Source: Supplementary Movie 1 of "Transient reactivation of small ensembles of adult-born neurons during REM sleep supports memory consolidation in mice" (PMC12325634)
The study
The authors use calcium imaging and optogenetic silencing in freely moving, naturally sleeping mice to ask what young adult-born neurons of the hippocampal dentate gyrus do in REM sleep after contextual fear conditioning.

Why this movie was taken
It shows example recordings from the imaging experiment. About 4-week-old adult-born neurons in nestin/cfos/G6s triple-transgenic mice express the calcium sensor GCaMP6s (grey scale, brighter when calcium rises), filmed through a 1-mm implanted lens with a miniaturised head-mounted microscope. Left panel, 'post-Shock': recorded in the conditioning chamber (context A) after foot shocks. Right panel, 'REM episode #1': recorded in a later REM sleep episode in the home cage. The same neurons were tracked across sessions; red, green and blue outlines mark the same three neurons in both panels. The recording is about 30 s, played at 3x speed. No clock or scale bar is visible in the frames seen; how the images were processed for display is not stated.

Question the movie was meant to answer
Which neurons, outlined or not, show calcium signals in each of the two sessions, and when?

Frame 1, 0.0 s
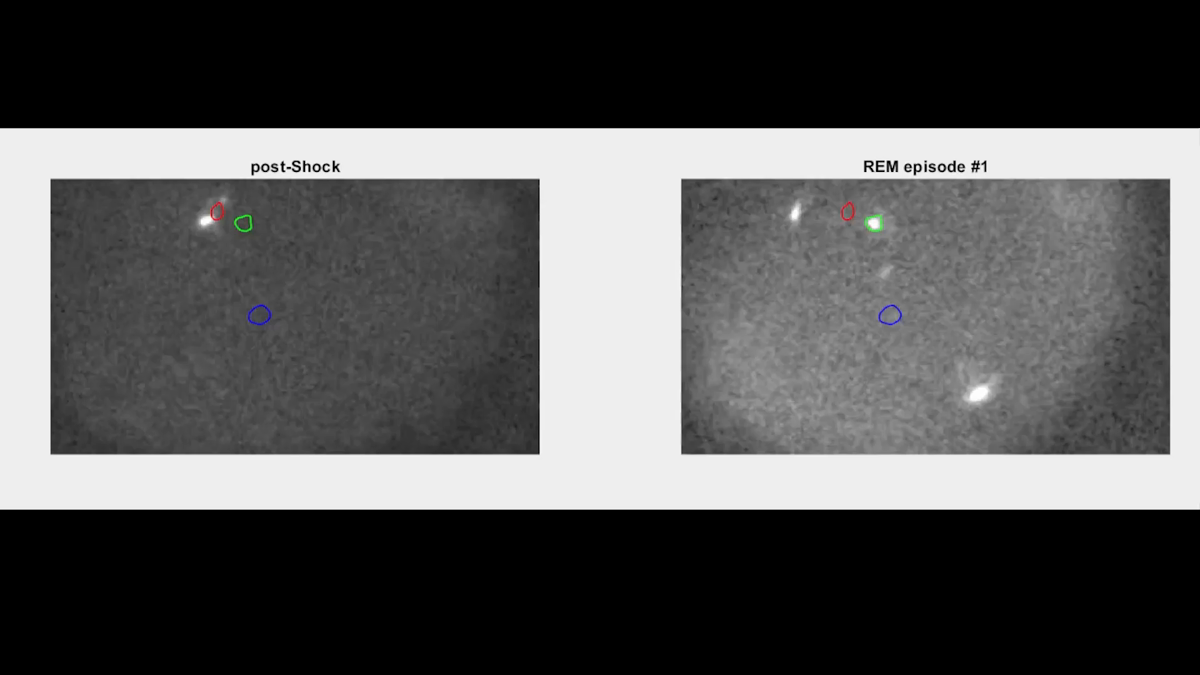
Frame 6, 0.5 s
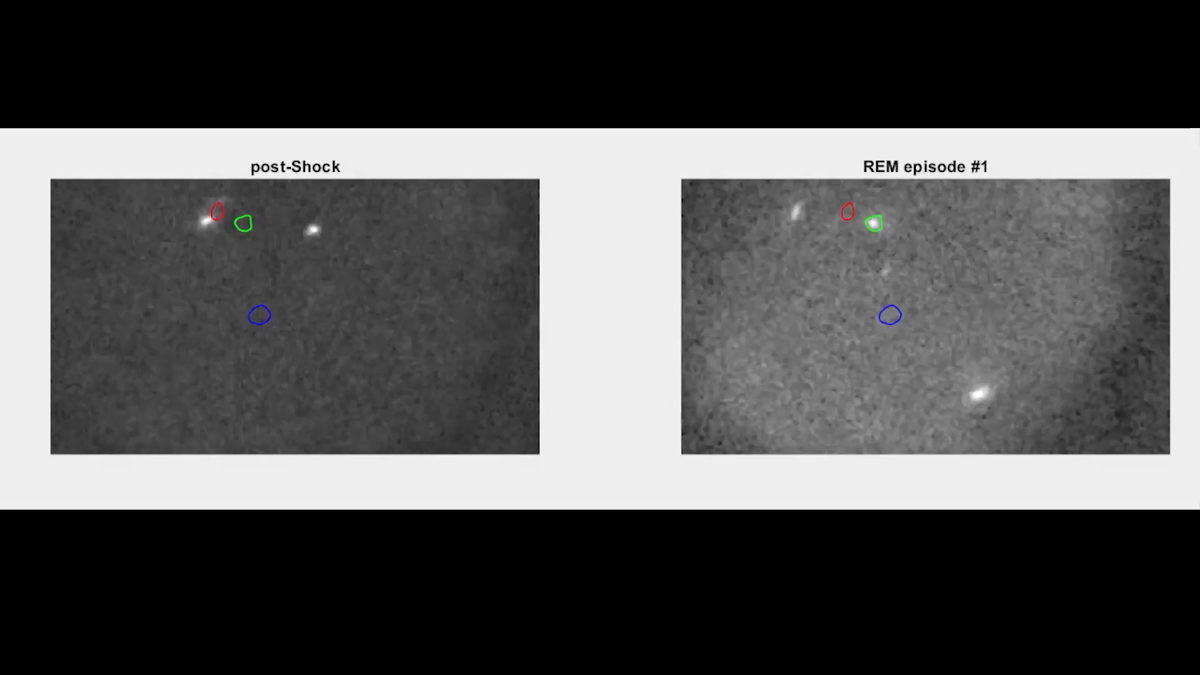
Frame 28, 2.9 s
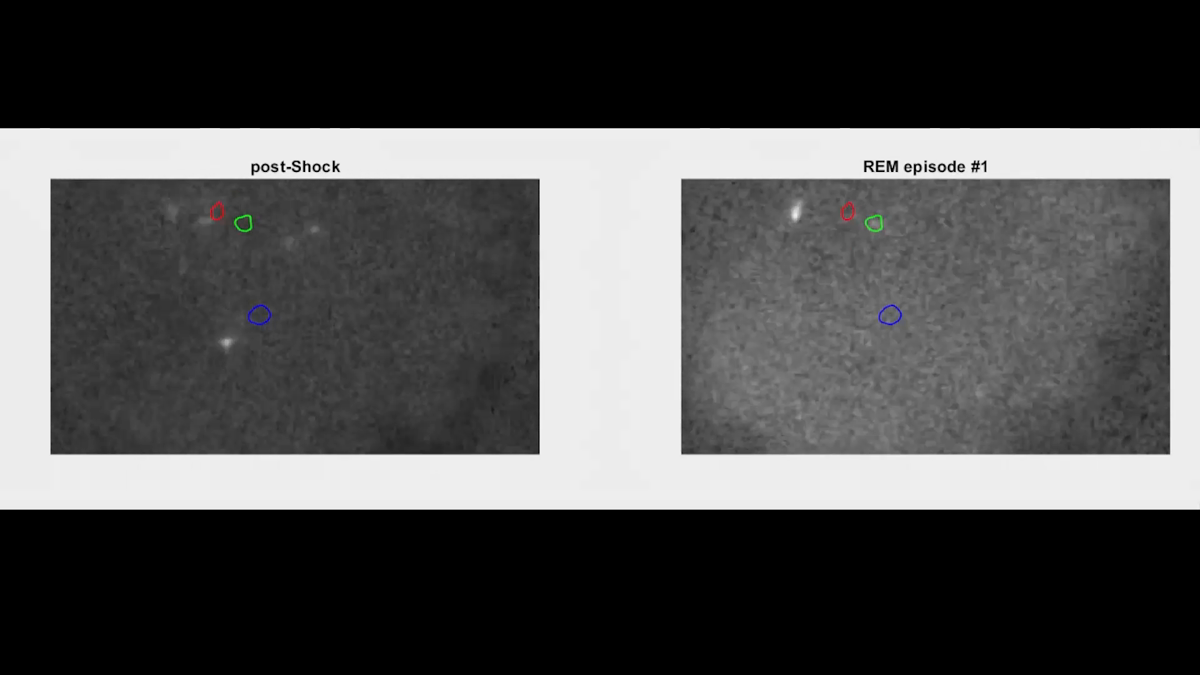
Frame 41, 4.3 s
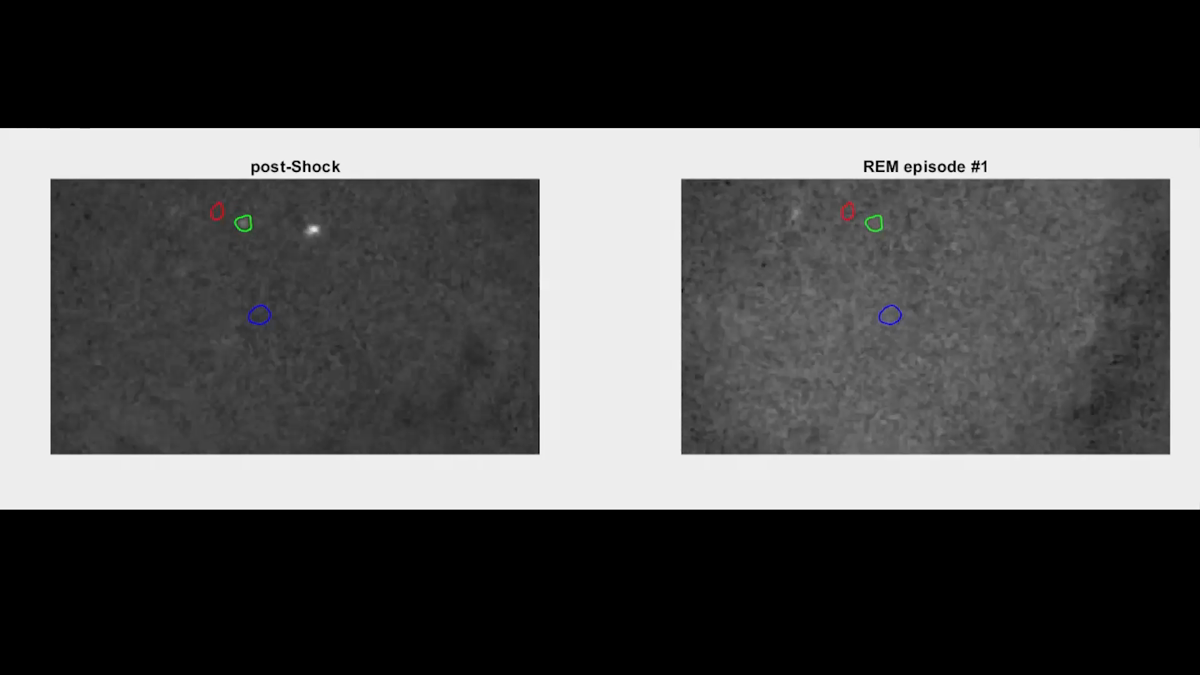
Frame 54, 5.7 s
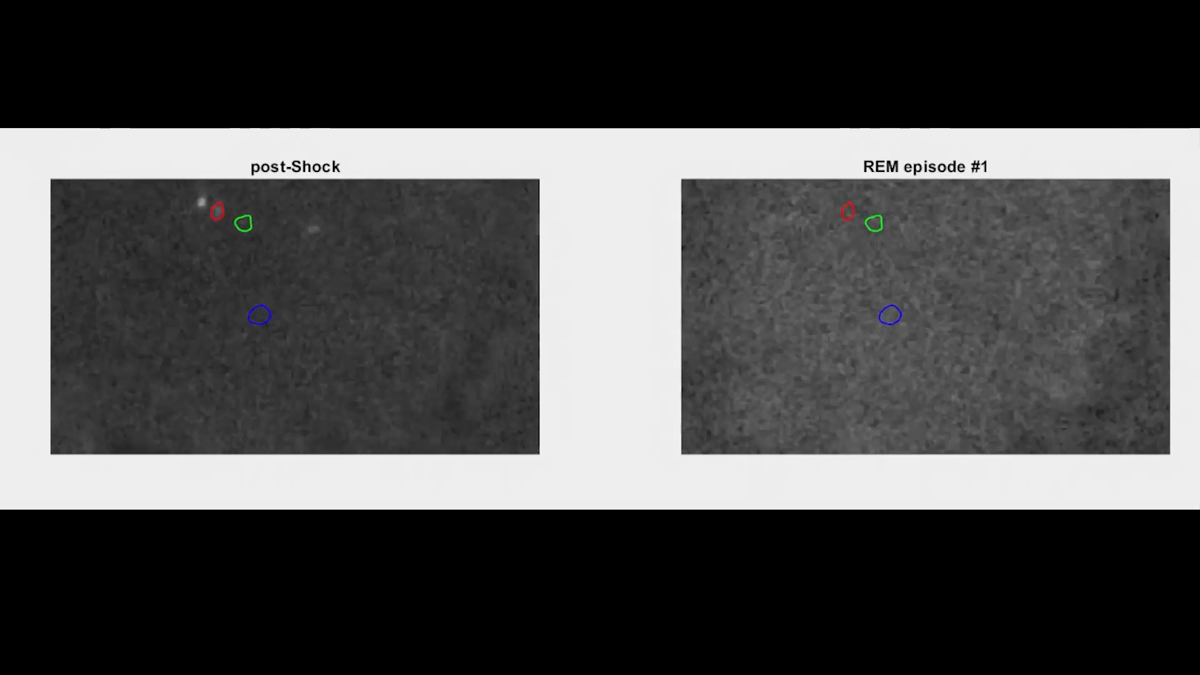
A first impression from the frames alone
REM clip opens on the shared decay of at least four sources, with the diffuse background also falling: possible population event just before the clip. Seen: at the first REM frame four well-separated sources are already bright and then dim together, although later in REM cells mostly fire one or two at a time. The diffuse field also starts bright and darkens over the first 5 s of playback. Inference: a synchronous event may have occurred just before the clip, for example at REM entry, in a phasic REM moment, or in the preceding sleep state. The background fall could be neuropil calcium clearing from the same event, but light-source onset, bleaching or display scaling could also cause it. The onsets themselves are not visible.

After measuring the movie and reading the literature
REM clip opens with four cells already fading
At the first frame of the one sleep clip, four of nine visible young neurons (one of them faint) are already bright and fade together, but their starts are not on film, chance overlap is not excluded, and the background glow that fades with them also fades at the start of the awake clip.

The tests that would settle this cannot be run: the frames before the clip, the EEG, the light-on time and other REM episodes are not available. The coincidence test that can be run is not robust.

What is seen is clear. At the first REM image 4 of 9 sources are already bright: the green-outlined neuron, a cell to its left, a distant cell and a faint source. They then fade together. Three decay with constants near 1.2 s of playback and the faint one near 2.0 s, like later single events. The lamp did not simply light every cell, because the 5 sources that fire later are not clearly bright here. After 5 s at most two are active together.

Whether they fired together is untested. Randomly shifted traces reach four at once with P 0.15 to 0.010, depending on threshold. Without the faint source, three reach P 0.58 to 0.13. Poisson counts are smaller, 0.0002 to 0.025, but assume a steady rate and an unselected frame. Only one of the four onsets could be dated, about 0.2 s before the clip, assuming equal events; green gave an impossible value. Left and green then fire again separately, at 2.4 and 6.6 s. In the awake panel four sources overlap at 4.8 s, as shuffling expects (P 0.48). Two later REM cells start in the same image, which chance would also give (P 0.13). I put a true event at about 20%.

The background gives little support. It falls in the REM panel from 118 to 77, but in the awake panel too, from 74 to 57. Both starts exceed every later window (11.2 and 5.6 sd). The maps are alike (r = 0.81), and sizes are 6.7 and 4.5 times pixel noise. It shows no matching rise at later onsets. I infer mainly a recording-start or display effect. Against this, the REM fall is larger, slower and two-step, and the map cannot separate light from neuropil calcium.

The paper does not treat this. Fig. 1, Supplementary Fig. 2, the movie legend and the passages read give session averages and correlations, no traces. The nearest work I opened, PMC7987346, shows sparse synchronous events in granule cells of awake resting mice. What would be new is adult-born neurons at the start of a REM clip, and one clip cannot establish it.

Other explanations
Cells (sums to 100% with the 65% above):
A. True synchronous event just before the clip, about 20%. For: 4 of 9 at once; P 0.010 at the strict threshold; red-side decay fits an onset about 0.2 s earlier if its events are equal in size. Against: depends on the faint source; only 1 of 4 onsets could be dated (green gives an impossible negative lag; distant clipped; faint has no second event); n=1; chosen after looking. The later blue and right onsets in the same image (28.7 s) do not help: any such pair among 7 onsets is expected by chance with P 0.13.
B. Clip start chosen to show activity, or carry-over from the preceding state, about 15%. The text does not say how the excerpt was chosen. Untested.
Background:
C. Neuropil calcium as the main cause, about 25%. For: two-step, slower REM fall; later slow fluctuations share the start map (|r| 0.78 REM, 0.75 awake). Against: awake panel falls too; no rise at later onsets.
D. Other slow change (haemodynamics, temperature), about 10%, untested.
Rejected: light onset alone making the four sources bright (5 of 5 other source positions not clearly bright). Focus or motion: not supported; three tracked centroids mostly stay within 1 px, red-side up to 2 px when dim.

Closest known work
Nearest: PMC7987346 (opened, passages). Two-photon imaging of granule cells in awake immobile mice: sparse synchronous events (more than four cells, 200 ms window), above shuffle in 9 mice. Same: sparse multi-cell coincidence in the dentate. Differs: awake, head-fixed, not adult-born-specific, onsets seen. Left as new, only if the event were real: adult-born neurons, at the start of a REM clip after fear conditioning.
PMC11968106 (opened, passages): granule-cell population calcium higher in NREM and REM than wake, with 0.01-0.03 Hz cycles in NREM. Differs: bulk and single-cell NREM rhythm, not REM-start bursts.
PMC7726349 (opened, passages): review by the same group; adult-born neurons sparsely active in REM. No multi-cell event in the parts read.
PMC6435325 (opened, passages): CA1 calcium rises from slow-wave sleep to REM; synchronous events are rare. Different region.
PMC11992088 (opened, passages): CaliAli pipeline; pixels are detrended because artefacts can arise where sessions are joined. Supports plausibility only.

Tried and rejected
Coincidence test without the faint source: lost significance (P 0.13-0.58). Same-image blue and right onsets as support: ordinary (P 0.13). Background map as a test of light versus neuropil: cannot discriminate. Dating onsets from a cell's later event: worked for 1 of 4 (red-side, about 0.2 s); green impossible, others had no second event. One exponential for background: poor in the awake low-left region, where the fit failed, and tau varies by region (REM 3.6-3.7 s, awake 1.1-2.5 s). Automated count of 5 at frame 1: one is a streak of the distant cell. Real seconds: the legend is ambiguous ('~30-s recording, played at 3x', file lasts 30 s), so times are playback. Searches for a measured light-onset transient in miniscopes found no direct test.

